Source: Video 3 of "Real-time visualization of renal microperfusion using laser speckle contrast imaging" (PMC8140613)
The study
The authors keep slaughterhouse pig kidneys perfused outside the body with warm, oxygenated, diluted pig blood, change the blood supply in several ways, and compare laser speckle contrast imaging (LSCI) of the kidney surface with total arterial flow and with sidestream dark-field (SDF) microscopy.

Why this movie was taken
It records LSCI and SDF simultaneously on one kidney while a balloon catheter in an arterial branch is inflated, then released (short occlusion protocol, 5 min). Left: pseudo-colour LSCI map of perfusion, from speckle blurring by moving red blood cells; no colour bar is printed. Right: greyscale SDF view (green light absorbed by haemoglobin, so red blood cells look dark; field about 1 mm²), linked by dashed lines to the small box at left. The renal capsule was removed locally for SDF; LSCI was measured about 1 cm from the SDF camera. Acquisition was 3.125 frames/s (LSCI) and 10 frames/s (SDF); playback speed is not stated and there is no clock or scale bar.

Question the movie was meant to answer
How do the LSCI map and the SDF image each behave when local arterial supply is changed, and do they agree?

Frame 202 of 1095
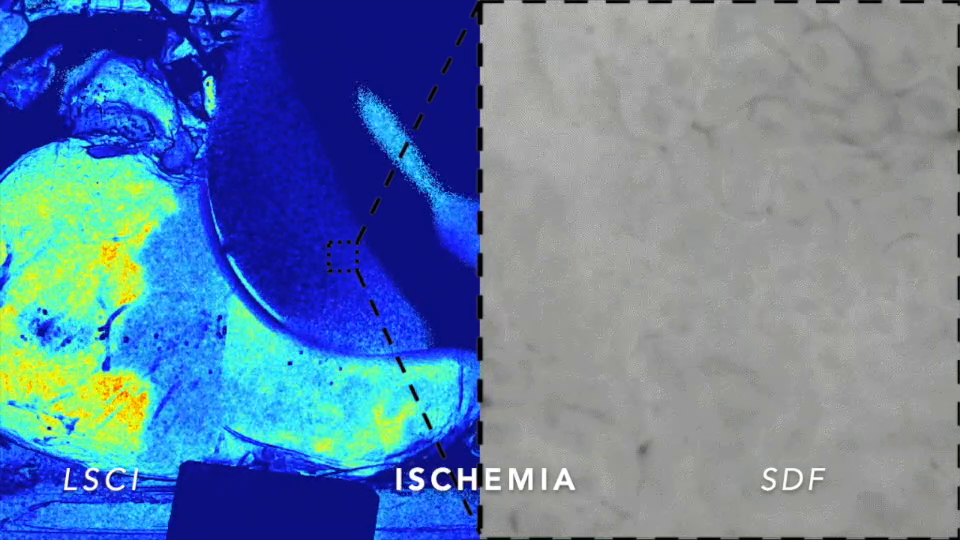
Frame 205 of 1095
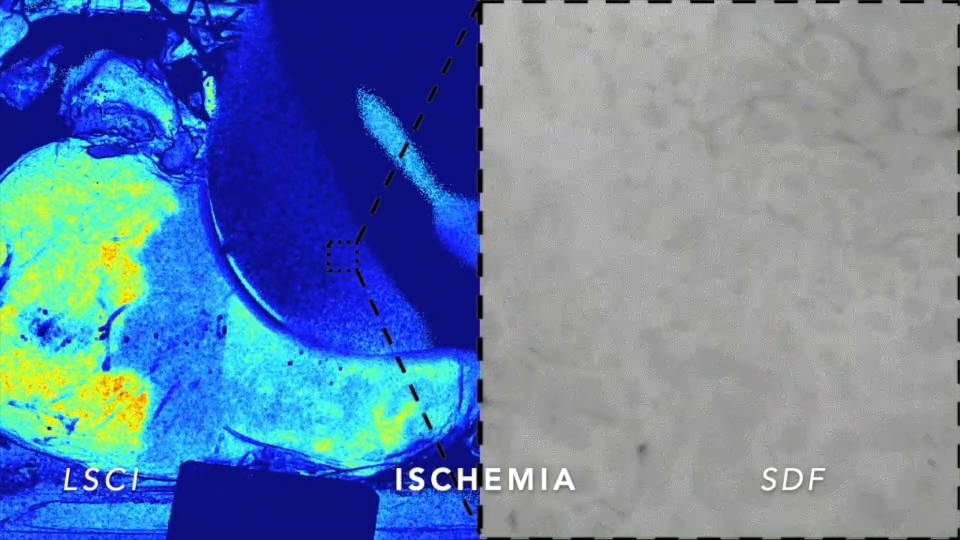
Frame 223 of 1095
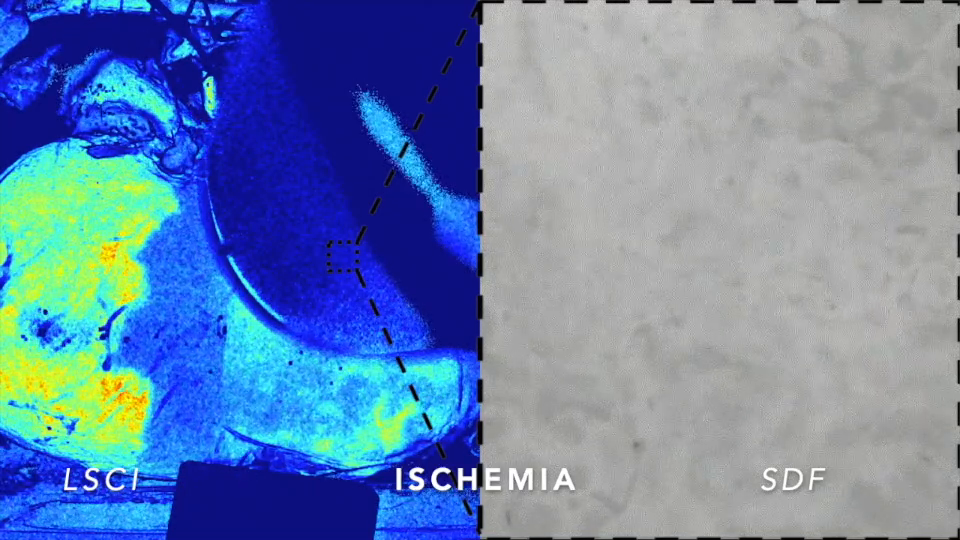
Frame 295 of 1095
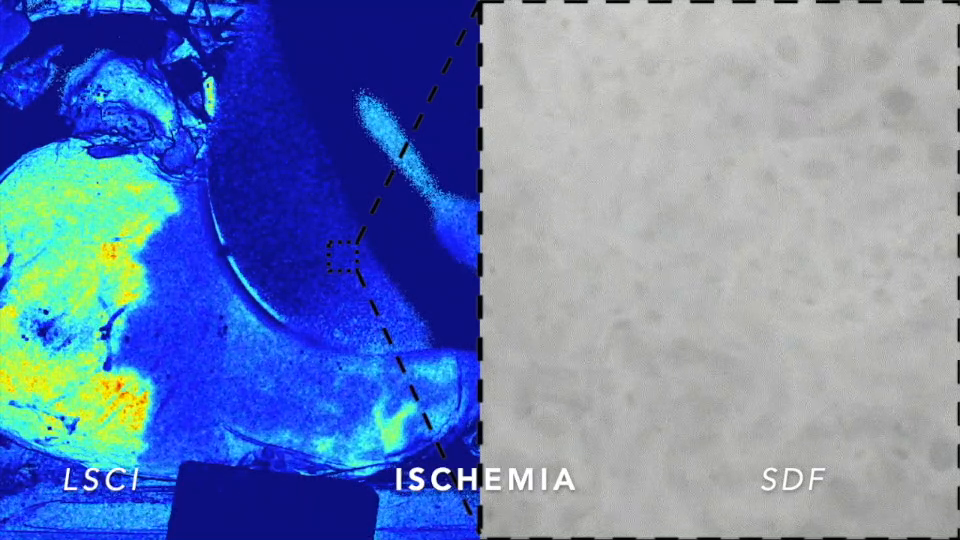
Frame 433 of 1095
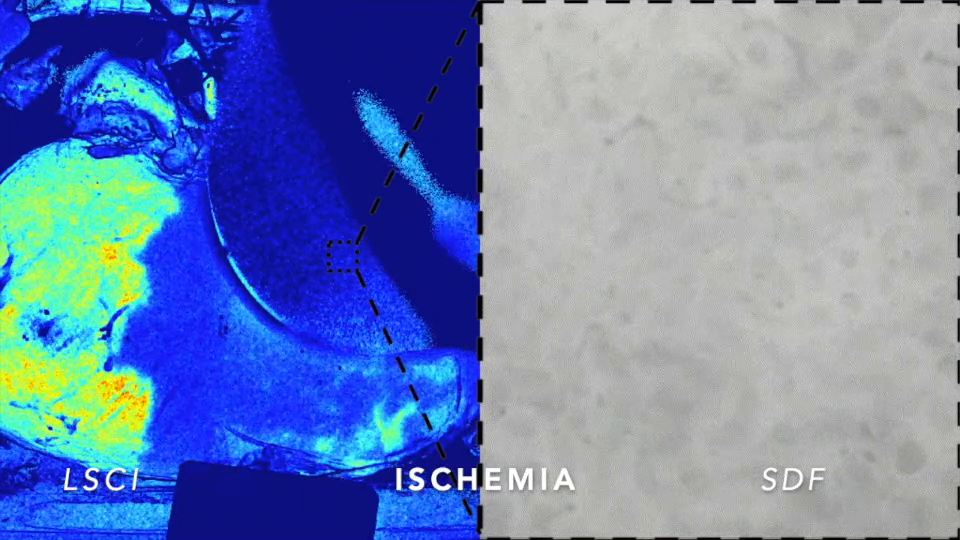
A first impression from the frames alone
An island of signal persists inside the starved territory. The patches keep an irregular, sharply patterned signal in every ischaemic frame, while the cortex around them falls to the floor. They fall late and the strongest weakens slowly. The notes do not settle their cause. A second small artery, capsular or perforating collaterals, or a leak past the balloon feeding one sub-branch would each leave such an island. Surface wetness, curvature or reflection could imitate it, but a purely static optical cause does not easily explain the slow decline.

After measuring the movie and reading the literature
Islands of blood flow inside a blocked territory
When a balloon blocked one artery of a pig kidney, a sharply outlined branching patch near the pole kept much of its flow signal while the tissue around it fell almost to the floor; a second kidney shows similar patches, and there most of them fade when gas blocks the whole organ's arteries.

The decisive test, blocking the whole renal artery of this same kidney, does not exist in the material, so what feeds the patch here is untested. That the patch is there is clear. When the balloon stops an arterial branch, cortex near the pole darkens unevenly: a Y-shaped patch, a blob and two polar patches stay bright. In 4 of 4 the contrast with the surround rises, the Y from 7.5 to 40.3 units. The Y keeps 69% of its baseline index, its ring 34% and open cortex 26%. The index ranks signal and is not calibrated flow. The shape stays put within 0.4 pixel.

The first reader's slow decline is half right. The Y weakens until about frame 560 and then holds; late in the occlusion all 4 patches stand slightly above that level. Simple drainage of trapped blood would not do that (inference).

Optics is the serious objection. The Y is faintly present before occlusion (r 0.69, shifted-window maximum 0.43), and curved rims look bright. The paper's other movies supply a control. Video 1 shows balloon occlusion in another kidney (the Methods put SDF in a separate extra kidney), again with islands. Video 2 shows the same view as Video 1, aligned to 0.1 pixel, when oxygen gas blocks the whole organ. Of 7 interior islands, 7 drop below a third of their balloon contrast. Against this, the rim mass keeps 11.7 of 25.2 units, a patch near the hilar edge is brighter under gas than under the balloon (150 vs 130), and the gas background is higher (103 vs 88).

I conclude that the interior islands in Video 1 depend on renal-artery inflow. By analogy only, the Y is probably fed the same way (about 0.6), through a neighbouring branch or past the balloon. In Video 1 both islands and surround brighten during occlusion, which suits a leak or opening collaterals. Venous reflux would pass the same gas test and is not excluded. Systemic capsular feeders are unlikely in an excised kidney.

The source paper prints the islands (Figs 5b and 8b) but a reading and a word search find no discussion of them. The nearest paper opened, PMC5815532, reports persistent perfusion after selective clamping in 5 of 30 patients. What remains new is a resolved shape, a time course and a control, in two kidneys. The use is cautionary: a region averaged inside a 'blocked' territory can mix starved and still-fed cortex.

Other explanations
1. Capsular or perforating collaterals, 0.12. For: the patch at about (260,80) in Video 1 stays bright under gas (base 184, balloon 130, gas 150). Against: kidneys were excised and surrounding tissue removed, so no systemic feeder; a capsular branch of the renal artery is possible.
2. Venous reflux from the perfused half, 0.12. For: it too would stop under whole-kidney gas block, so the control does not exclude it; intrarenal veins anastomose (established knowledge). Against: open outflow gives little back-pressure (inference). Test not possible here.
3. Static optics (curvature, exposure, wetness) as the whole cause, 0.10. For: faint baseline Y; rim mass under gas keeps 11.7 of 25.2; tip lies at the edge. Against: 7 of 7 interior islands nearly vanish under gas, in the other kidney; the Y loses about a third and recovers.
4. Passive drainage of trapped blood, 0.06. For: slow early fall, tau 141 frames. Against: plateau and slight late rise in 4 of 4 patches.

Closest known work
Nearest: PMC5815532 (opened at passages). After super-selective renal branch clamping, fluorescence showed persistent perfusion of the tumour area in 5 of 30 patients and slightly fluorescent edges in 2. Same: incomplete devascularisation after branch occlusion, seen at the surface. What is left as new: resolved island shape, time course through occlusion and release, and a whole-organ gas control in pig kidneys.
PMC6032469 (opened at passages): capsular collaterals can leave a thin cortical rim in cortical necrosis; rim, disease and CT differ.
PMC9614169 (opened at passages): 11 porcine kidneys, segmental occlusion, predicted against ischaemic regions Dice 0.82 (0.63-0.88); no islands in the passages read.
PMC7527108 (opened at passages): sheep arterial casts; no collateral test.
PMC4162534 (search entry only): speckle flow mapping of rat kidney; no branch occlusion in the abstract shown.

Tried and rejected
- Lack of overshoot in the Y as proof it was never ischaemic: overshoot follows position (raw r -0.80, partial r -0.05).
- Whole-territory correlation of Video 1 islands with gas frames was 0.71, or 0.55 without the top, which speaks for optics. That mask was mostly rim; an interior fine-scale test gives r 0.31, slope 0.11 and the per-island count gives 7 of 7 reduced. The rim part of the objection stands.
- Islands as first to reperfuse after gas: no difference (half-return 144 vs 146).
- Island fluctuations as inflow coupling: uninformative, the drape shares them (r 0.73).
- Real time: no clock, not converted.
- A first gas comparison returned nothing and was rerun.

